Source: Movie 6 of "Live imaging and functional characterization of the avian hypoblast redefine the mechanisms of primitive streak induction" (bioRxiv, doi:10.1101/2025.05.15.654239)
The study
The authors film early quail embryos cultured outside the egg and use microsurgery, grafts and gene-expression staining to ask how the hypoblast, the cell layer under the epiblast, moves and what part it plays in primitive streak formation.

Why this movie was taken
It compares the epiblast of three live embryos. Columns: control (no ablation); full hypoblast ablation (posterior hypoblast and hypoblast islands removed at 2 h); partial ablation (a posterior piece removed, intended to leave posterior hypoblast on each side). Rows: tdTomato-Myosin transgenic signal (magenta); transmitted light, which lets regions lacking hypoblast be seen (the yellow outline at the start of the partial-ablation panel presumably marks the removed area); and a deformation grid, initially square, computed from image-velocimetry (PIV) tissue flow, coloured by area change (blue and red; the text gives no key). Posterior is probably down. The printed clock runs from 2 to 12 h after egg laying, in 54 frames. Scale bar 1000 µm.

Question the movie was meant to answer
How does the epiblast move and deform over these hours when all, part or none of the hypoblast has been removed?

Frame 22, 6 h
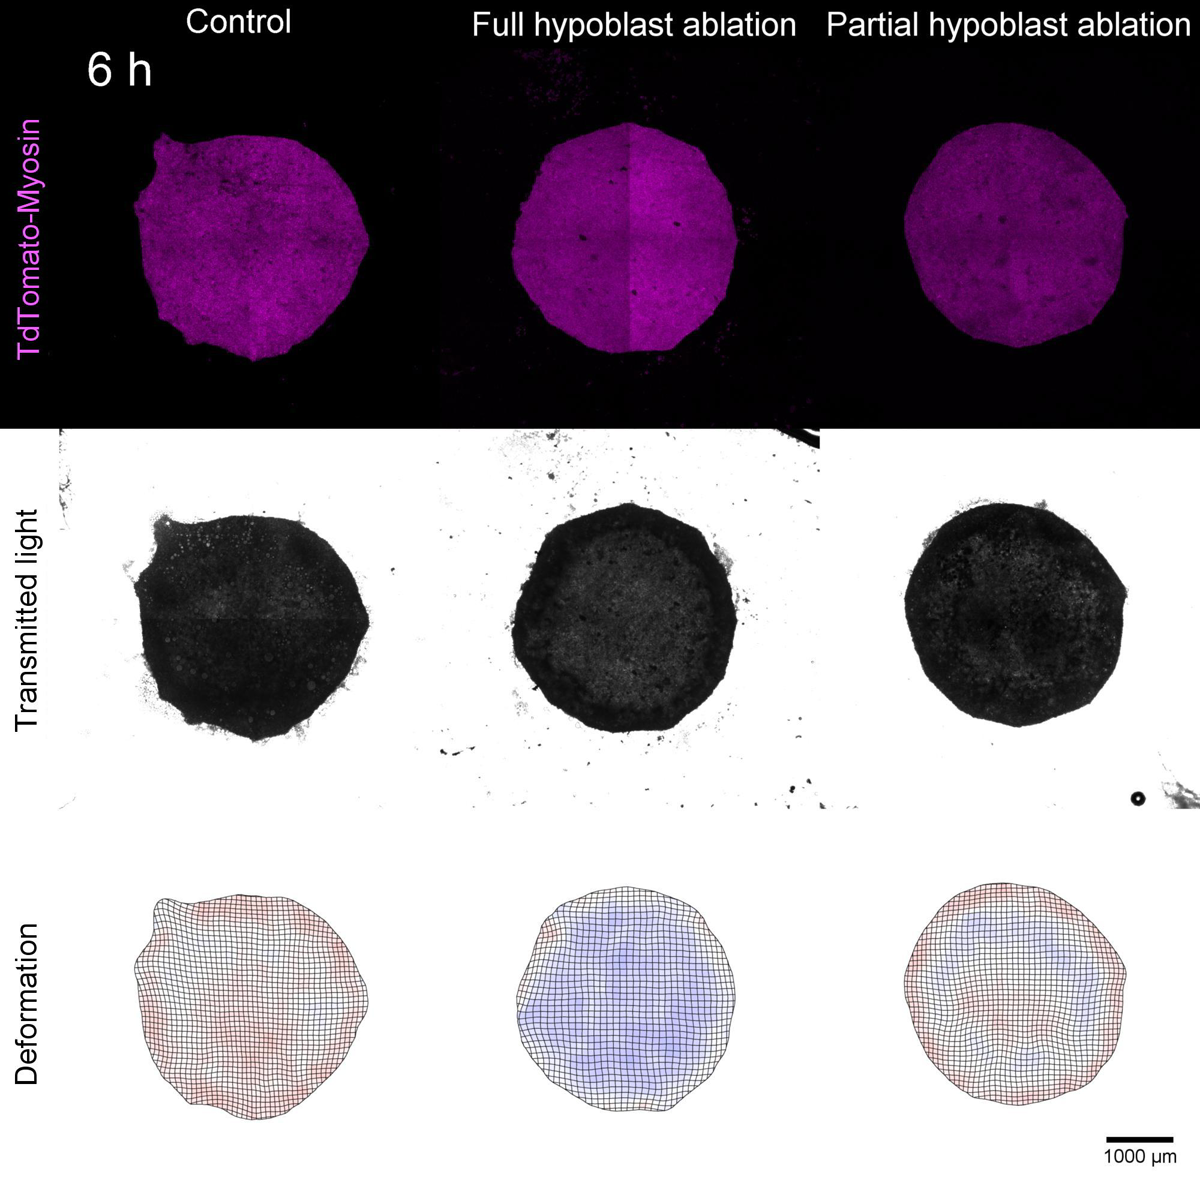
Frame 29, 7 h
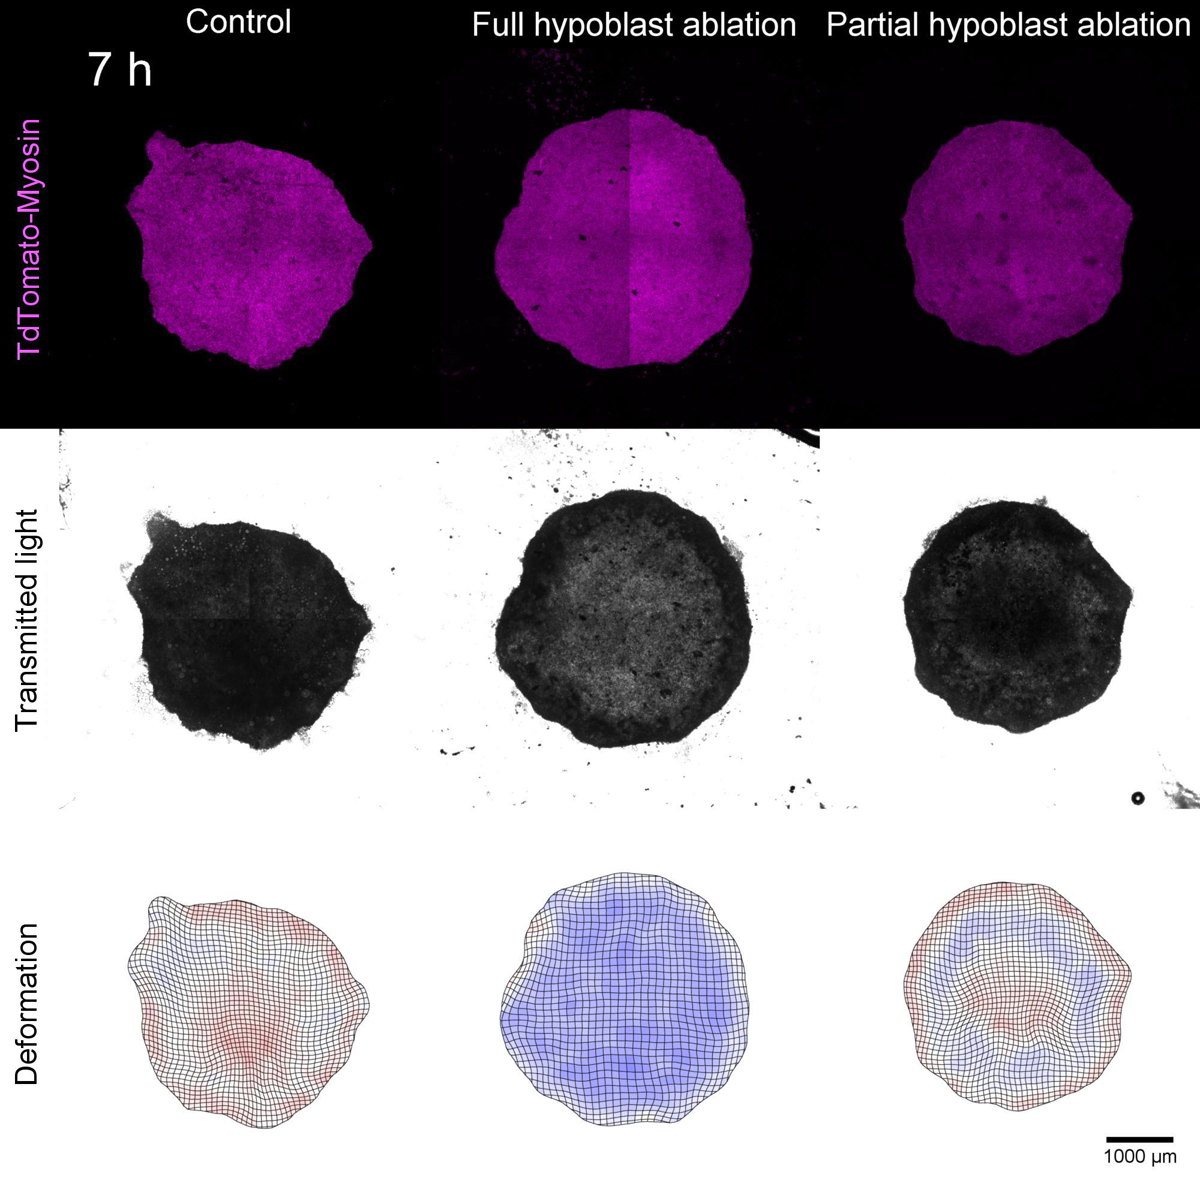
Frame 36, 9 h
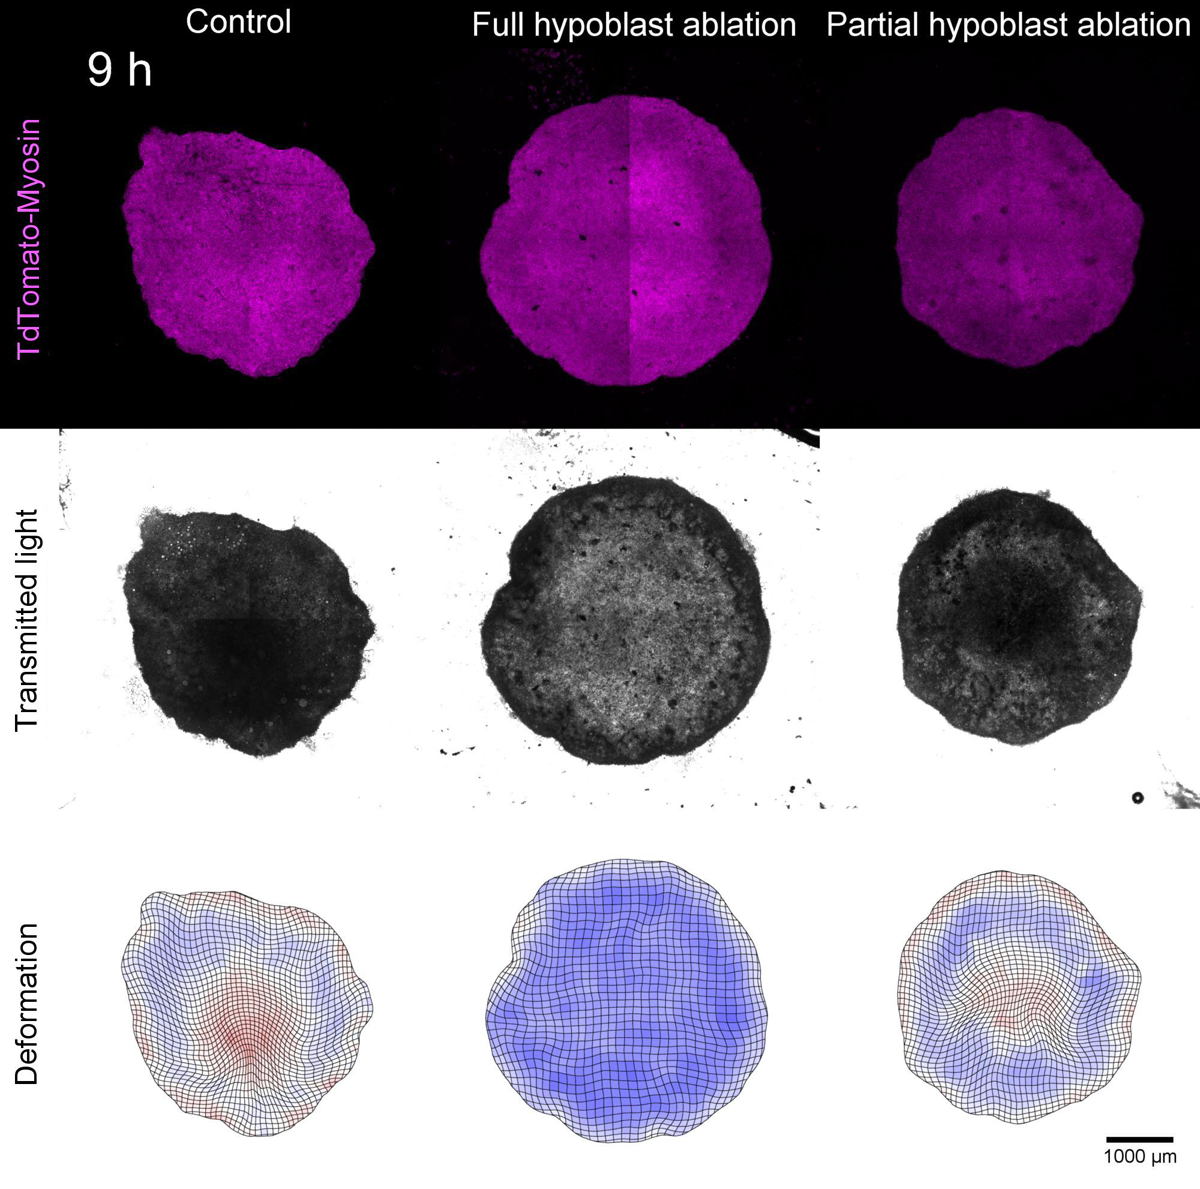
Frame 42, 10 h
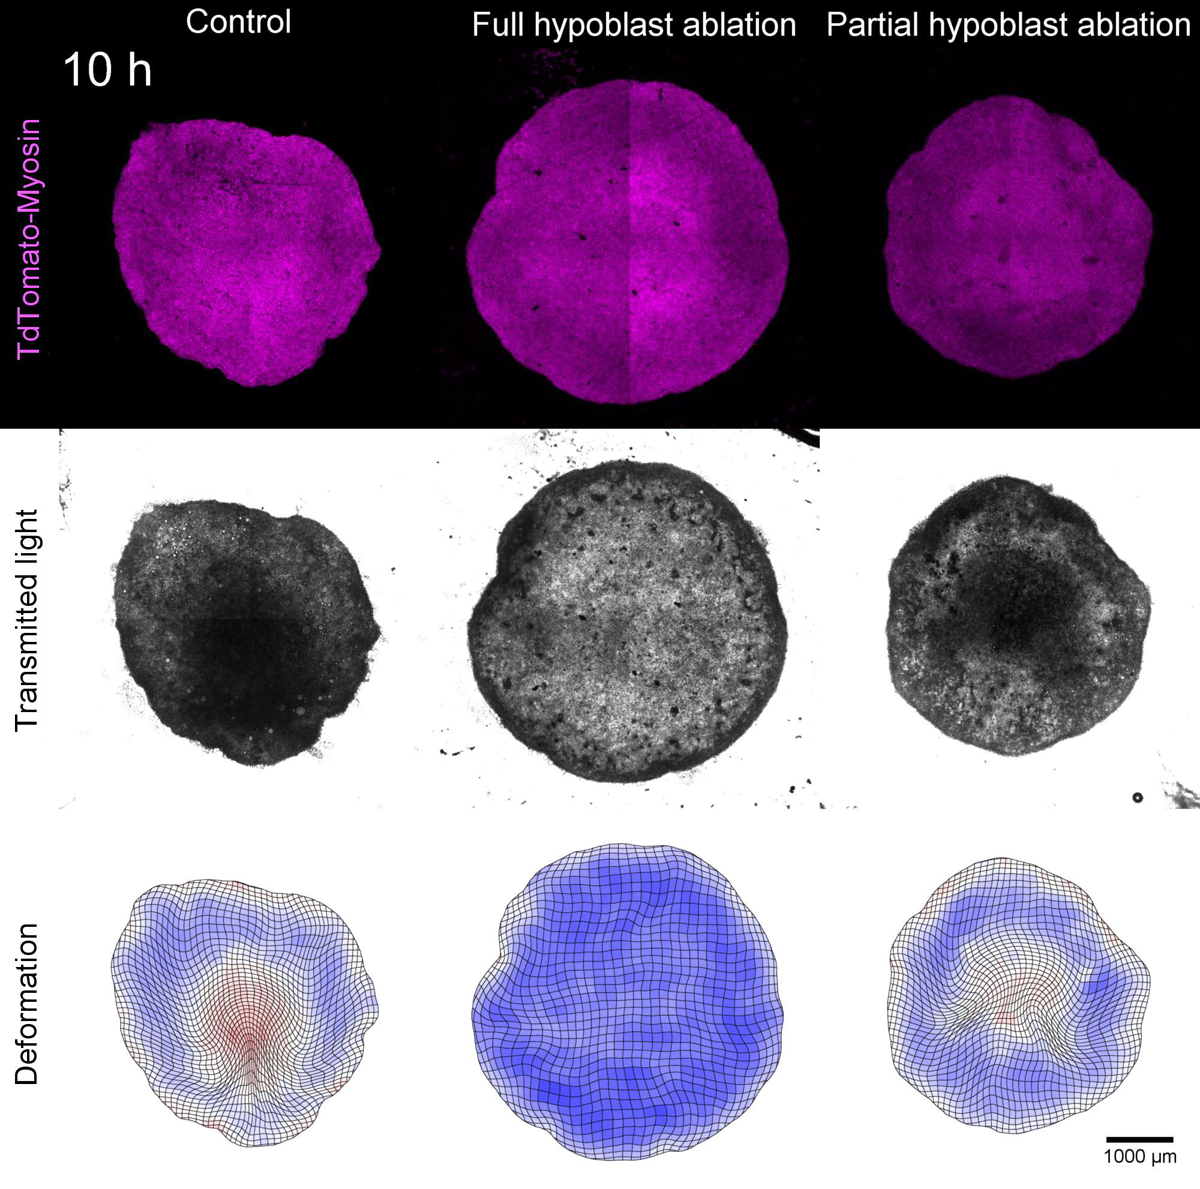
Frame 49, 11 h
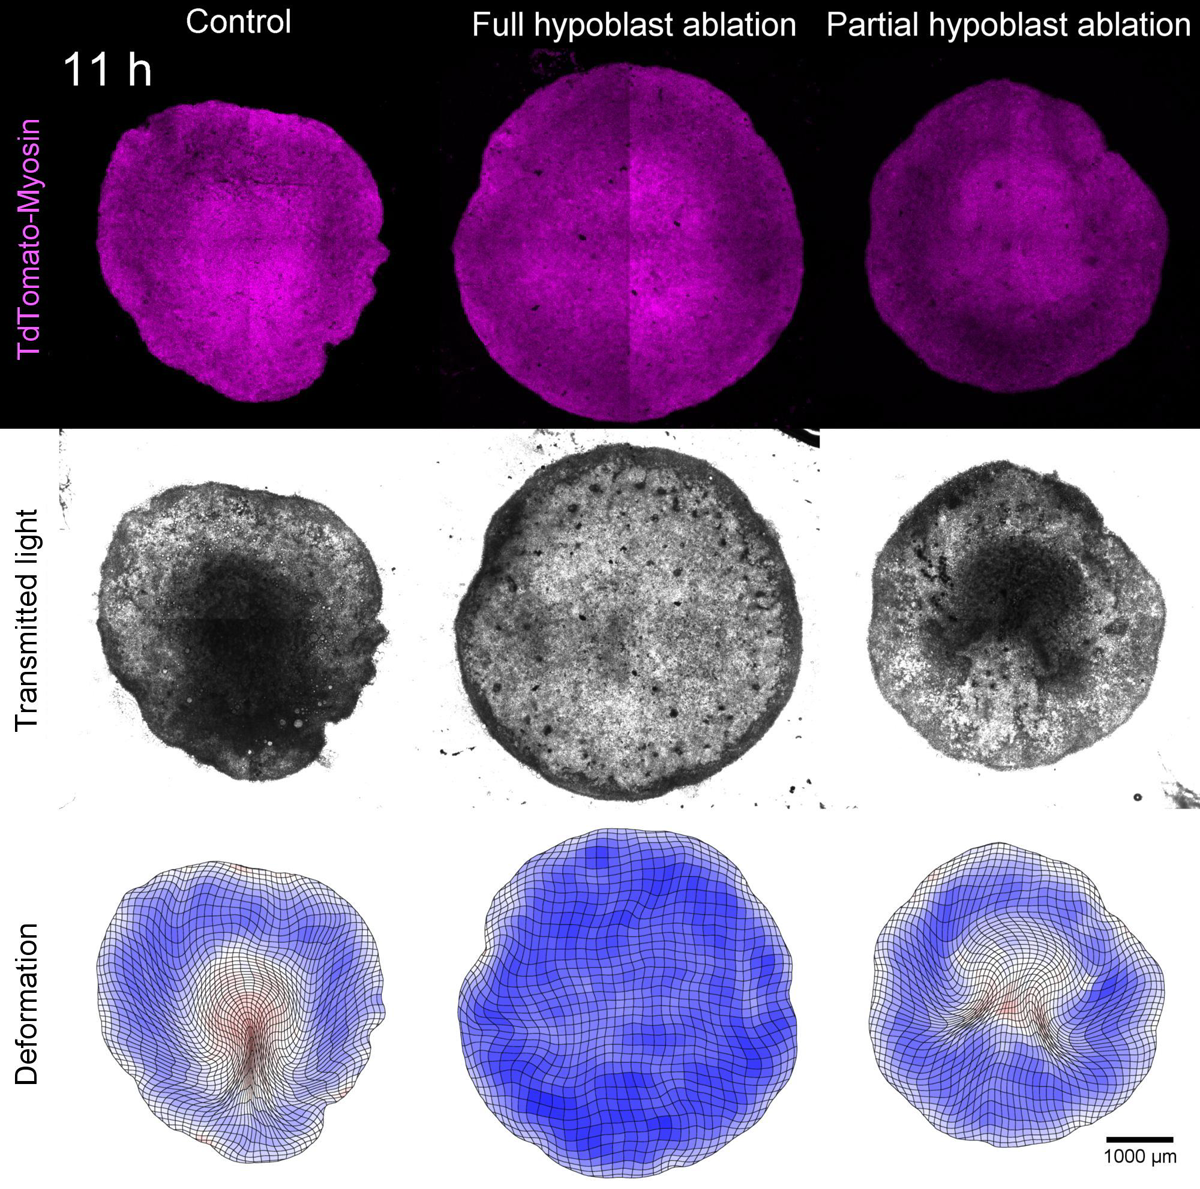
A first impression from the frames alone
Discrete dark clusters become prominent in the supposedly hypoblast-free interior. Seen: small dark spots scattered through the pale interior become more distinct from about 6 to 7 h, and by 10 to 12 h look compact, roundish and widely distributed. Inference: they could be newly ingressed cells forming hypoblast islands, residual lower-layer cells rounding into clumps, yolk-rich cells or dying cells. Part of the change could simply be better contrast as the sheet thins. If they are regenerating islands, their presence did not restore convergence within the movie.

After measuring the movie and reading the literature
Dark clumps appear where a ring thinned
In one quail embryo stripped of its hypoblast, 57 of 64 dark spots seen at the end move with the expanding sheet and about 46 of those 57 sit on tissue that lay under the dark outer ring at the start, which suggests, but does not prove, that they are leftover lower-layer tissue; the other 7 are fixed dirt.

Two tests that would decide this are missing: a marker or death stain on the spots, and a check of whether each spot appears just as the dark ring thins over it or only later, in clear tissue. What follows concerns one embryo.

Removing the hypoblast at 2 h leaves a pale sheet ringed by a dark border. As the sheet more than triples in area, strong dark blobs inside it rise from 2 to 34. Of 64 spots detected at the end with a separate detector, 7 are dirt: they stay put while tissue slides 15-41 px, and they shade tdTomato too. The other 57 move outward and on average leave no tdTomato shadow, so I infer they lie on the hypoblast side. The fixed specks gain contrast about 1.5-fold, so part of the 'emergence' is optical; moving spots gain far more.

Flow measured separately in the two image channels places the tissue under 46 or 47 of 57 moving spots beneath the border at 2 h, against about half of random points; only 7 lie on tissue that was pale. Enlarged strips clearly show irregular dark material becoming a round spot in 4 of 7 hand-picked ring-area cases. From 10 to 12 h, 38 segments become rounder and smaller with unchanged summed darkness.

Other measurements pull the other way. Of 50 ring-area segments, 22 are first detected at frame 39 or later; the ring is too dark to say whether they were hidden. Six of eight pale-area segments exist by frame 7, but two appear late, and all six followed from frame 15 grow in area and darkness, some more than contrast gain allows. Summed darkness doubles between frames 30 and 54, and the shape test from frame 36 misses significance. Material therefore gathers before it compacts, and its source is unknown.

I favour pre-existing lower-layer tissue, mostly germ-wall margin by position, at about 0.55; newly formed clumps remain a serious rival. The first reader's 'residual cells rounding into clumps' is partly supported, 'regenerating islands' is not shown, and better contrast and debris each explain a share.

The paper draws and stains residual islands and says full removal is hard; its 20 h chick image is peppered with specks that its legend does not mention. The nearest paper opened describes islands and a yolky germ-wall margin not attached to the epiblast, which would make detachment plausible. What remains new is the timing, rounding and location of the clumps. That is a modest finding; a FOXA2 and cell-death stain with a labelled germ wall would settle it.

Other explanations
1. Newly formed clumps (ingression from epiblast, or gathering of scattered lower-layer cells after 2 h): about 0.25 as a main source. For: late first detection in 22/50 ring-area and 2/8 pale-area segments, growth in 6/6 early pale-area segments. Against: only 7/57 lie on former pale tissue, where islands would be expected; flat density after f42. Local gathering of residual cells would also give the growth.
2. Dying cells or free yolk carried with the tissue: about 0.12; not tested.
3. Contrast alone: about 0.05 for the whole effect; it explains part (fixed specks 1.5 fold).
4. Debris: true for at least 7/64, not for the 57 that move.
5. Active migration of ring cells relative to the epiblast: not resolved.
The four identities for the moving spots (main reading and rivals 1-3) can overlap; the small remainder is other causes.

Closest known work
Nearest opened: PMC7058932 (by keyword): hypoblast begins as islands; germ wall and its margin are large yolky cells, the margin not attached to the epiblast. Same tissues; differs in being intact chick, without ablation or clump dynamics in the passages read.
PMC9270967 (by keyword): germ-wall margin overhangs as a non-adherent flap; its ablations concern marginal zone and area opaca.
PMC1852305 (by keyword): hypoblast dissected and returned; no clumps in passages read.
PMC11785533 not opened (listing). PMC3283119 could not be read. Older hypoblast-removal work is largely outside the open collection.
Left as new, in one embryo: timing, rounding and ring-tissue location of moving clumps after hypoblast removal, and their separation from fixed dirt.

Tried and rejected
Spot template tracking to f1 drifts in the near-black ring (median 9 px from flow), so flow was used for origin. Two pale-area masks were wrong, corrected; the ±4 px border limit was not varied. A magenta flow run failed on array size. 'Contrast only' and 'all debris' are rejected as full explanations; new formation is disfavoured, not rejected. My earlier wording that clumps 'trace to' the ring is narrowed to the tissue beneath them. Segment links can merge neighbours, so group medians are safer than single lineages. Searches for clumping after hypoblast removal found nothing direct.

